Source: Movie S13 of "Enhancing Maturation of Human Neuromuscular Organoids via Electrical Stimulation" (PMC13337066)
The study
The authors grow organoids containing spinal cord neurons and skeletal muscle from human induced pluripotent stem cells, give them repeated electrical pulses during development, and compare their structure and activity with those of unpaced organoids.

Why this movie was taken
It is one of a set recording movement without pacing in control and trained organoids. This one is a day 60 organoid of the "chronic, stable" group: pulses of 0.5 Hz, 10 V, 10 ms for 30 min every other day from day 30 to about day 60. The line is most likely WTC-11 with GFP-tagged titin (not stated for this file), but the image is greyscale and appears to be transmitted light, with no marker colours. One organoid sits in a little medium at 37 °C; the view is its outer edge, chosen where neural and muscle regions intercalate. Grey is organoid, white is background. Single panel; scale bar 50 µm. Original recordings lasted 10 min at 0.096 s per frame; the movie's playback speed and the portion shown are not stated.

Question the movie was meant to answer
Does the organoid's edge move when no pulses are applied, and if so how far, how often and in what pattern?

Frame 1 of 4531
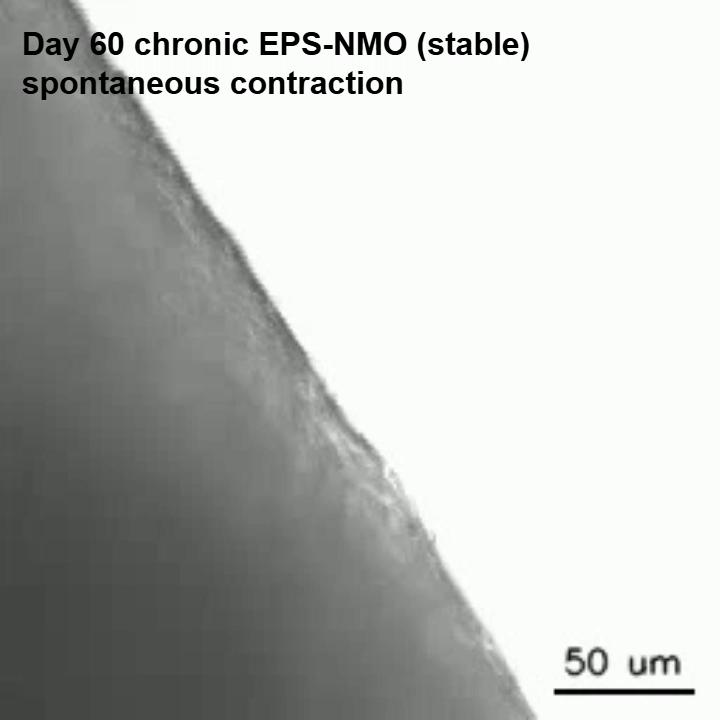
This is the rim of a day 60 human neuromuscular organoid, in which spinal cord neurons and skeletal muscle fibres have developed together from one stem cell source. In such tissue, motor neurons release acetylcholine onto muscle receptors; the fibre depolarises, calcium leaves the sarcoplasmic reticulum, and myosin pulls on actin until calcium is pumped back. Neurons that fire in bursts would make many fibres shorten together, while immature fibres can also twitch on their own. With no pulses applied here, any contraction must arise inside the organoid, and the rim acts as its readout, because fibres pulling beneath it should drag the surface along. The question is whether a month of 0.5 Hz training has left tissue that contracts by itself, and how strongly and regularly; movement alone will not separate neural drive from muscle-intrinsic activity.

For now the organoid presents a compact, intact margin, nearly straight with a few shallow bumps. Fine streaks run roughly along the surface in the outer few tens of micrometres, perhaps elongated muscle cells or neurites, though without markers they cannot be identified; deeper tissue is too thick to resolve. One frame cannot tell rest from contraction, so this edge position serves only as the reference.

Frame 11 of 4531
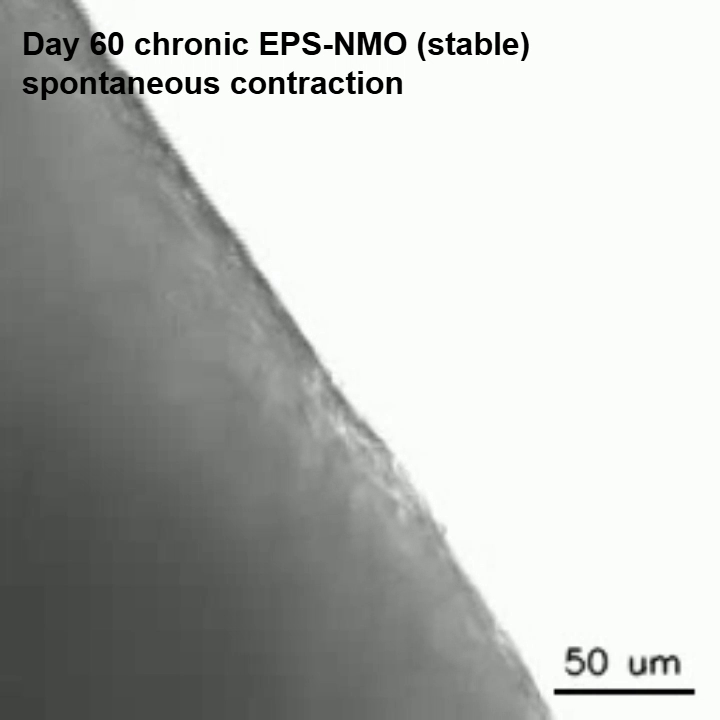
The organoid moves with no pulse applied, so force is probably being generated or released by its own muscle. The rim has shifted outward into the medium, only about 2 µm at one end of the visible margin but roughly 5 µm at the other, and the surface streaks and a small spur travelled with it, also sliding a few micrometres along the edge. Nearly all of this happened in the first five frames, after which the rim held its new position, so slow growth or drift is unlikely.

The uneven shift and the flattening of the shallow bumps mean the tissue deformed as well as moved. Two readings fit: fibres were already shortened at the start and have now relaxed, letting a slightly buckled surface spread, or fibres out of view have contracted and pushed this flank outward. A quick tilt of the whole organoid could contribute. Whether the rim returns, and to which position it settles, should show which state is rest.

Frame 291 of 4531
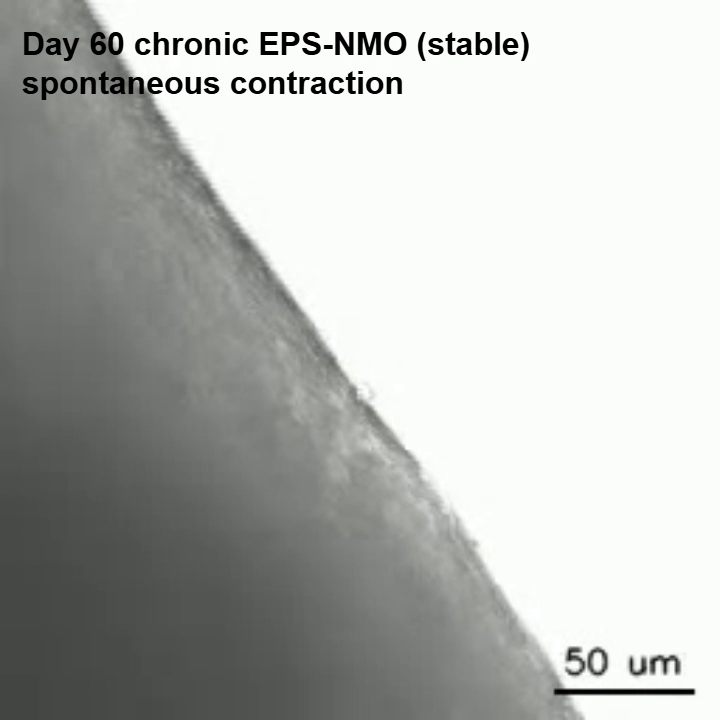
The organoid's quick opening shift fades into a slow outward creep, so both look like parts of one decelerating movement rather than separate twitches. Near the kink, about half of this interval's outward travel came within the first two dozen frames, and the rest took more than 200. The kink and the spur moved roughly 5-6 µm outward and 7-10 µm along the rim. The margin advanced about 7-8 µm at one end but only about 3 µm at the other.

That uneven swing suggests that the whole organoid is slowly turning or sliding. Surface streaks came into sharper view and a small rounded body appeared on the rim, as expected if the tissue rolls through focus. A passive body settling in the medium would slow down like this, but so would viscoelastic tissue recovering from a contraction that ended before the recording began. Two brief inward wobbles of about a micrometre or less were quickly undone and are too small to call twitches. Spontaneous contraction remains unproven here.

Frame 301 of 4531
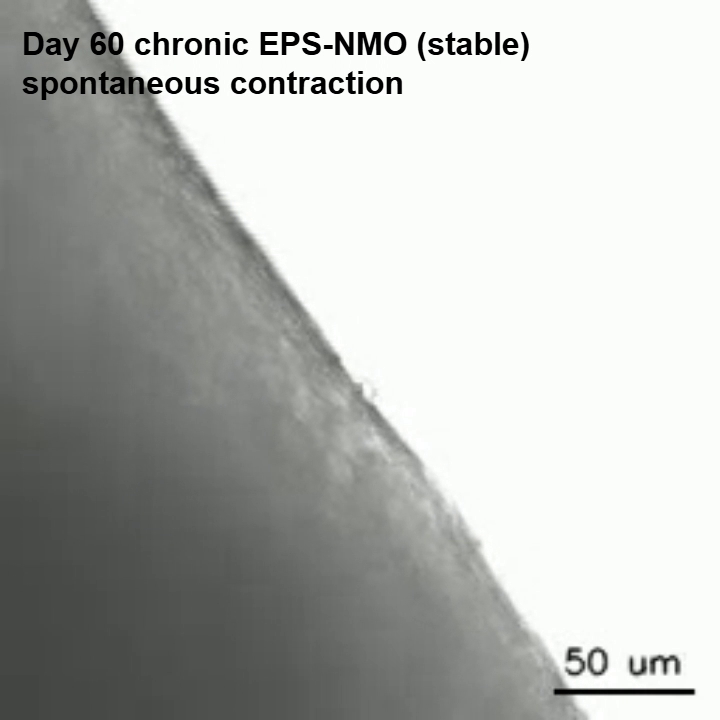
The organoid makes a small outward nudge, quicker than the creep I described before. Its rim hardly moves in the first few frames, then advances about 1-2 µm into the medium in the next seven or so. The earlier creep averaged only about a quarter of a micrometre outward per ten frames, so the tissue does not reposition at one steady rate.

The small body, kink and spur all shift outward with little slide along the edge, and their spacing barely changes, so the surface layer is being carried rather than visibly shortening. A weak contraction or relaxation deeper in the organoid could probably bulge this flank outward, but a jolt of the whole organoid in the medium would look much the same. This tempers my earlier emphasis on smooth turning, yet one micrometre-scale step without a return is not proof of a twitch. Recoil or repetition at similar size would favour muscle activity, though not reveal whether neurons trigger it.

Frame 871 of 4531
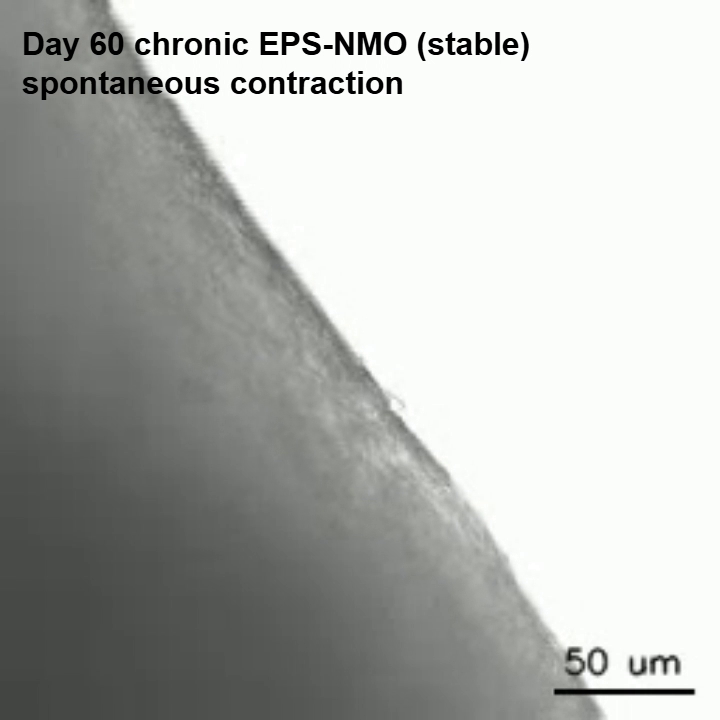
The organoid takes back its last small outward nudge and then keeps sliding in one direction while losing speed. The rim drew in again by about a micrometre within roughly twenty frames, so that nudge was a brief excursion rather than a lasting step. Over the whole interval its small surface body then moved about 6-7 µm outward and 9 µm along the rim. The earlier creep covered a comparable distance in about half as many frames. The margin advanced by roughly 4-6 µm along its length, so the uneven swing seen before has given way to a more even shift.

The body and nearby kink travelled together with their spacing almost unchanged, so the surface fibres probably did not shorten appreciably. Drag and friction slowing a loose organoid in the medium would explain the slide, though slow relaxation of muscle tone elsewhere could too. The reversal of the nudge keeps a weak twitch possible, as does one later inward wobble of about a micrometre that also recovered, but shaking of a loose organoid would look the same at this size.

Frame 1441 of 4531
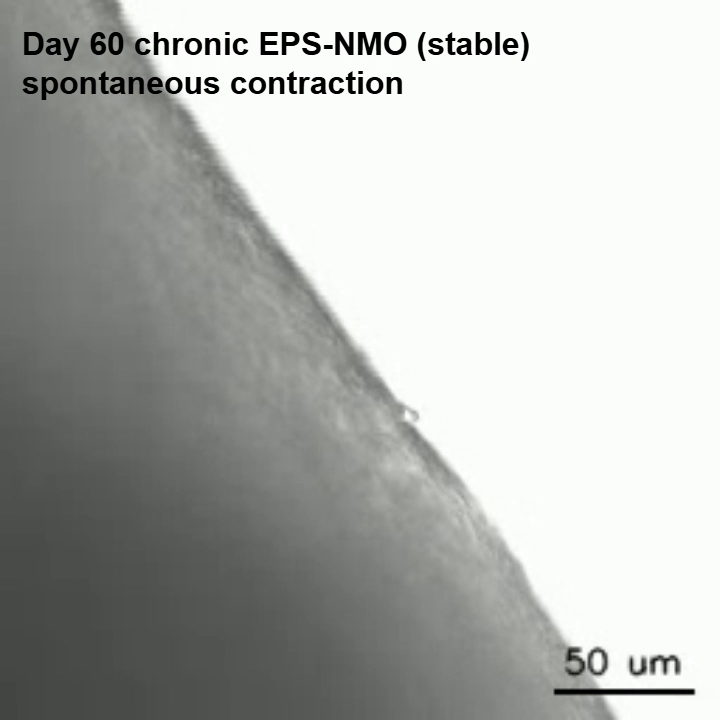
The organoid keeps slowing as it drifts the same way, which strengthens the idea of a loose body settling rather than muscle contracting in cycles. Over as many frames as the last interval, its small surface body slid about 6 µm along the rim and only about 2 µm outward, roughly half the earlier travel. The advance was spread over the interval, and the margin moved outward by a similar 2-4 µm along its length.

The body and the nearby kink kept nearly the same spacing, so the surface fibres show no measurable net shortening. The small body now stands out more clearly from the rim, probably because the tissue is still rolling slightly through focus. Muscle tone relaxing elsewhere could fade in the same way, but nothing here requires it. The rim also dipped inward by about a micrometre on two occasions, most clearly near frame 993, and recovered within about eight to sixteen frames. Weak twitches deep in the tissue could do this, as could small shakes, so contractile silence is not shown.

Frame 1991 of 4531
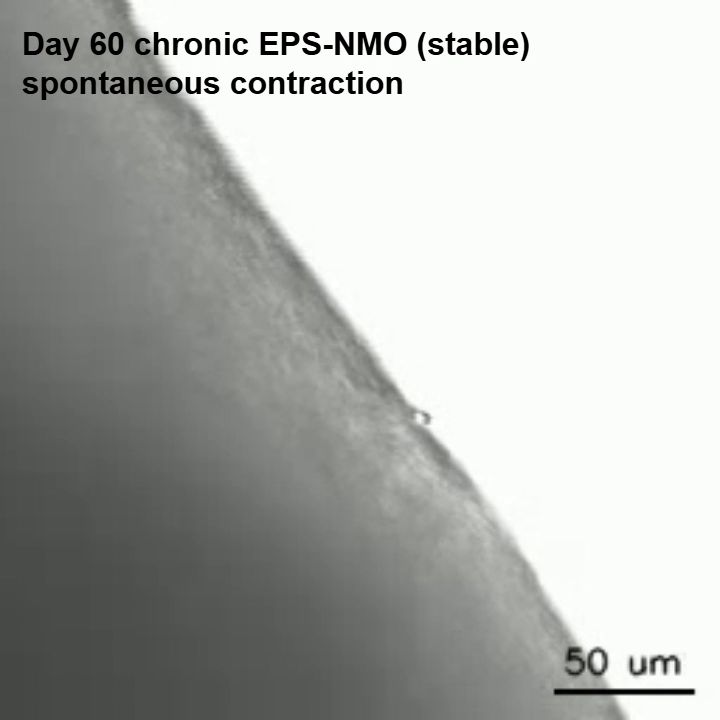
The organoid's drift is fading further, but its direction has changed: the slide along the rim slows while the outward push persists. Over nearly as many frames as before, the small surface body moved about 3-4 µm along the rim (previously about 6) and 2-3 µm outward (previously about 2). The margin also advanced 2-3.5 µm along its length. This movement was gradual, and no reversal exceeded the sub-micrometre scatter between sampled moments.

The kink kept pace with the body, so the surface layer was again carried without measurable shortening. A single loose body simply coming to rest should probably lose both components together, so my settling account may be incomplete. The organoid could also be sagging and spreading slightly under its own weight, or muscle tone deeper inside could be easing. A continuing roll could produce the same mix. None of this requires cyclic contraction, though twitches that recover between samples would still escape notice.

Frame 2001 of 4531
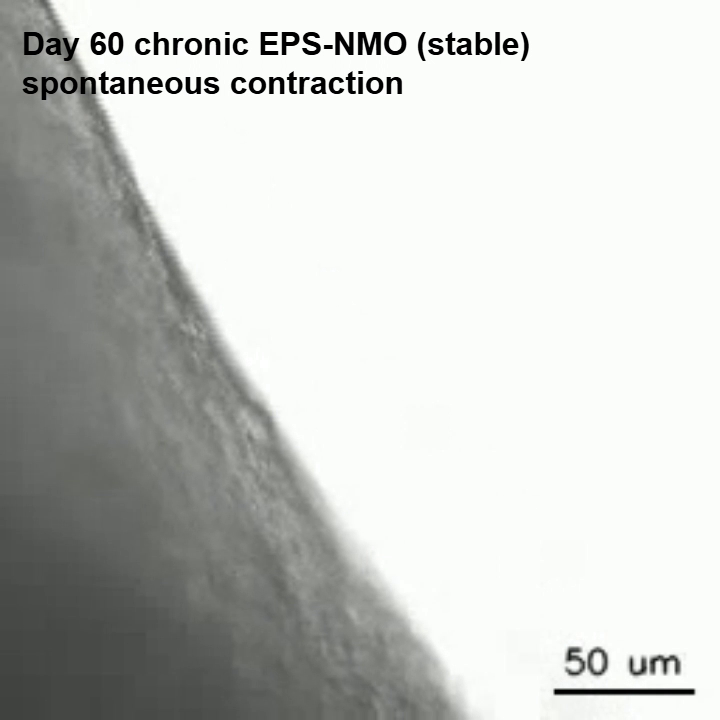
The organoid abruptly pulls its flank inward, the first large, fast movement in this recording and the best candidate so far for a spontaneous contraction. The rim withdrew about 28 µm at one end and 45 µm at the other within seven frames or fewer, then stayed near its new position for the next three. This reverses the slow outward drift and dwarfs it, so passive settling cannot be the whole story.

Many fibres shortening together, probably elsewhere in the organoid, could drag this flank inward and turn it by several degrees. The small surface body is no longer visible and sharper streaks have appeared, so the tissue has also rolled or shifted through focus; without shared landmarks, local shortening cannot be measured. A knock, passive slip of the loose organoid, or a break in the recording could look similar. Recoil or repetition would favour muscle, without showing whether motor neurons triggered it.

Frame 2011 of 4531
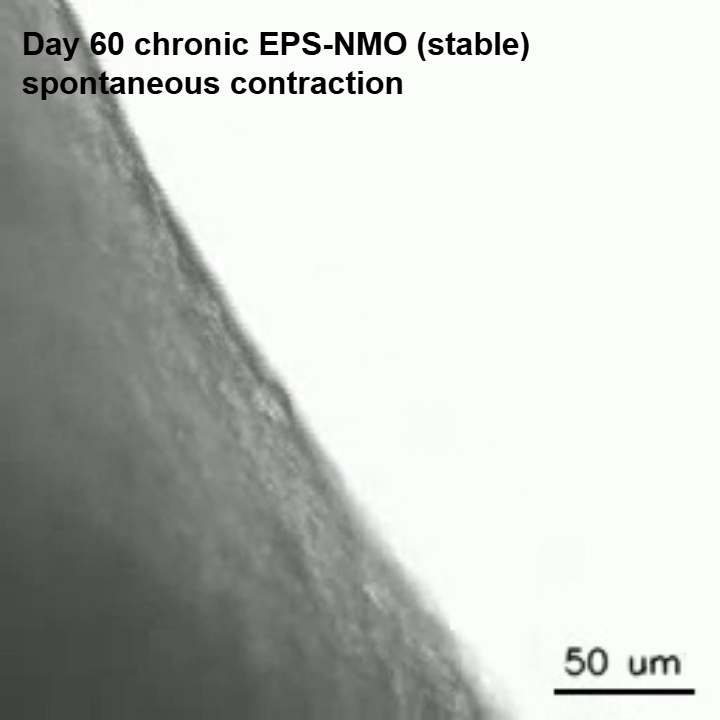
The organoid begins to recoil soon after its sharp inward pull, which is what a contraction followed by relaxation would produce. The rim springs back outward by about 6-7 µm at one end and up to 10 µm toward the other, nearly all of it in the first five frames. That recovers only about a fifth of the withdrawal. The remainder could be muscle still holding tension, tissue that is slow to spring back, or a loose organoid that has slid to a new resting place.

The surface texture moves about 8-10 µm outward and 3-4 µm back along the rim, and patches tens of micrometres apart keep their spacing to within about 1-2 µm, so this stretch is being carried without measurable local shortening. Calcium reuptake would let fibres lengthen while stretched tissue pulls back, probably out of view. The rebound makes a recording break alone less likely, but a knocked organoid could also rebound, and one event reveals no rhythm or neural trigger.

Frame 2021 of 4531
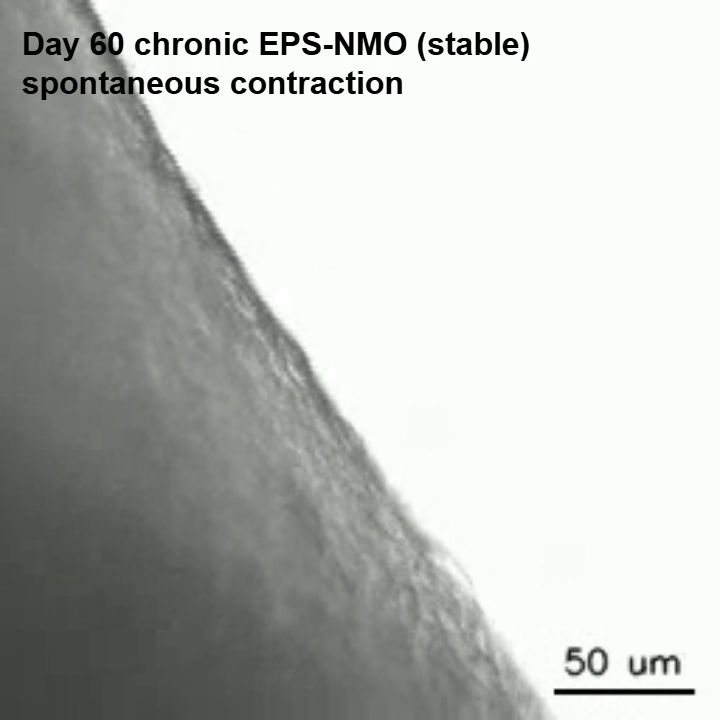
The organoid springs outward faster than in the first rebound, so recovery from the sharp pull is gathering pace and looks more like muscle letting go than a loose body stuck in a new resting place. The rim advances about 9-12 µm toward the two ends and about 14 µm at its most mobile stretch between them. With the first rebound, about half the withdrawal is now regained.

The advance is slightly uneven, so the tissue probably deformed as well as turned. Surface patches move about 12-13 µm outward and 7-8 µm back along the rim, and those that can be followed keep their spacing to within about 2 µm. Local shortening or lengthening is therefore not detected, and the changing texture fits tilting through focus. Cross-bridges detaching across many fibres while stretched tissue recoils would speed recovery up in this way. A disturbed organoid rolling back remains possible. The abrupt pause after the step is too brief to read as muscle holding, because it may only reflect repeated movie frames.

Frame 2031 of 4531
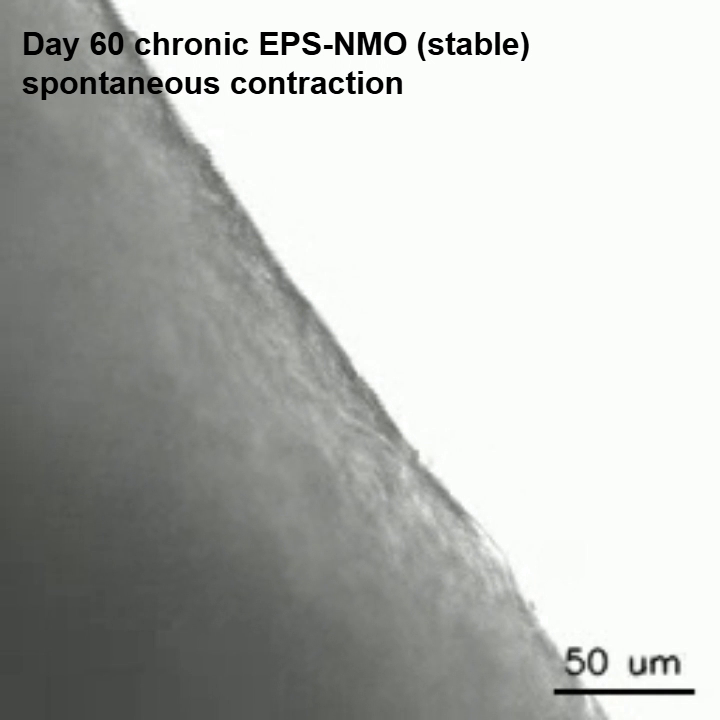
The organoid keeps recovering from its sharp inward pull, but more slowly, as expected if muscle has largely relaxed and stretched tissue is easing back to shape. The flank moves outward about 10-14 µm in all, and its rate falls: eight frames bring first some 4-11 µm and then only about 4-6 µm. Added to the earlier rebounds, roughly four fifths of the withdrawal is regained, fairly evenly along the margin.

That near-complete return weakens my earlier idea that the organoid had slid to a new resting place. Recovery started slowly, sped up and is now slowing, which is the smooth course of a single relaxation with elastic recoil, so fibre groups letting go one after another are not needed to explain it. Small rim bumps come into view and the surface slides several micrometres back along the rim while moving outward, so the tissue is also rolling. A displaced organoid rolling back therefore remains possible, and neural drive is untested.

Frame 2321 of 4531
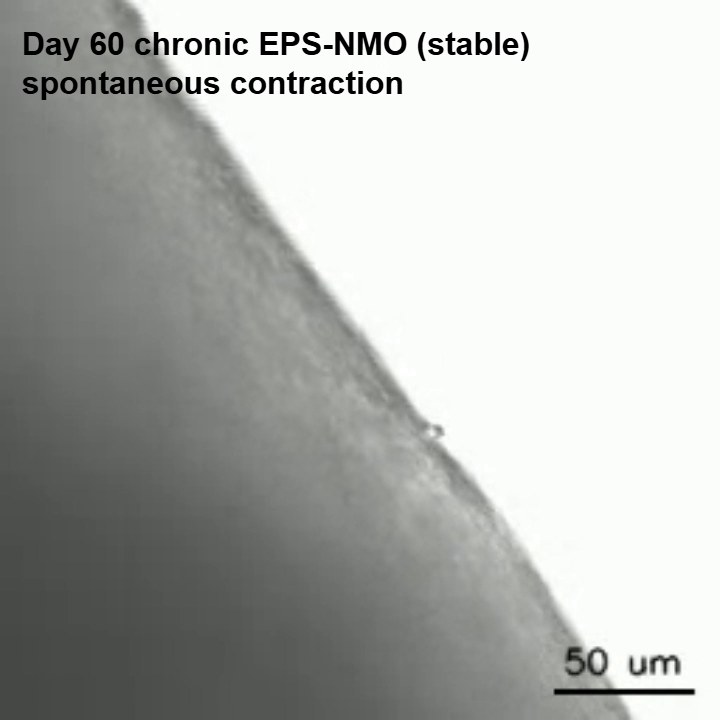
The organoid completes its recovery and returns to a slow outward creep, the course expected when muscle releases tension and viscoelastic tissue refills its former shape. Its rim advances about 7-10 µm along its length, about half of that in the first fifth of the interval. Added to the earlier rebounds, essentially all of the withdrawal is regained. A small rounded body stands clear on the rim again, probably the one that disappeared during the pull, so the tissue has also rolled back toward its earlier orientation. This reversal of position and tilt weakens a permanent slip, though a jolted organoid settling back would behave similarly.

The return is not perfectly smooth. The body and rim dip inward together by about 1-2 µm three times, near frames 2049, 2121 and 2161. The last two recover within about eight frames, the first over about sixteen. No second large pull appears. Weak after-contractions of a few fibres would look like this, as would rocking of the organoid as it settles. The dips are unevenly spaced, so they show no clear rhythm.

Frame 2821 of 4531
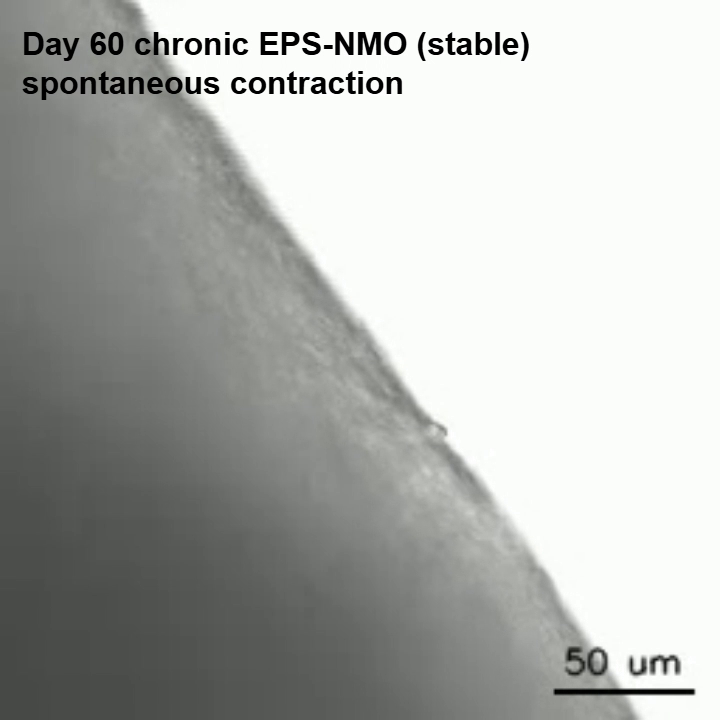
The organoid is mostly quiet again, with a slow residual creep, but its flank still gives brief, weak inward tugs. Near the start, and again near frame 2753, the small surface body and most of the margin drew in by roughly 1-2 µm and were back within about eight frames. In the second tug the body also slid nearly 2 µm along the rim and returned, so the tissue itself moved rather than only its outline. A few fibres shortening out of view would do this, though a shake of the loose organoid would look much the same.

Between these tugs the body crept about 2 µm outward and the margin about 1.5-3 µm. The rim is slightly straighter below the body, which now sits closer against it, so the surface layer is probably still rolling a little as residual stress eases. The large pull has not been repeated, which argues against sustained large-amplitude rhythmic contraction here. Weak, irregular activity between rare large events would fit, but small passive disturbances are not excluded.

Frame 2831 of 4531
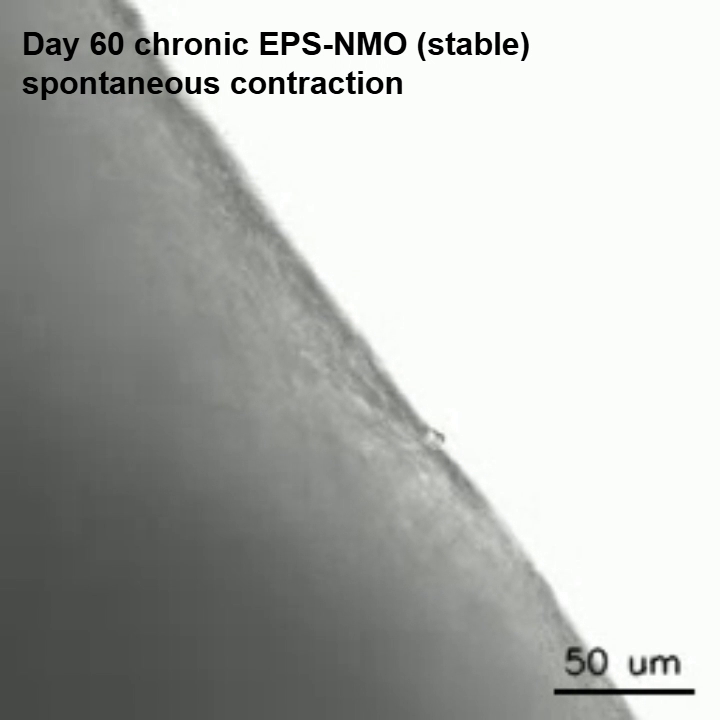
The organoid breaks its slow creep with a small, quick inward pull, in the same direction as the earlier large withdrawal but less than a tenth of its size. The rim does not move in the first two frames. By the eighth it has drawn in by roughly 2-3.5 µm, with a slide of 1-2 µm along the edge, and it then holds. The previous creep took hundreds of frames to cover a similar distance outward, so slow settling explains this poorly.

A few fibres shortening out of view would probably tug the flank this way, somewhat more strongly than in the brief tugs described last time. The small surface body and a neighbouring rim bump keep their spacing, so the surface is again carried rather than visibly shortening, and the sharper streaks beside them suggest slight rolling. No recoil has appeared yet, so a passive slip remains possible, and neural drive is still untested.

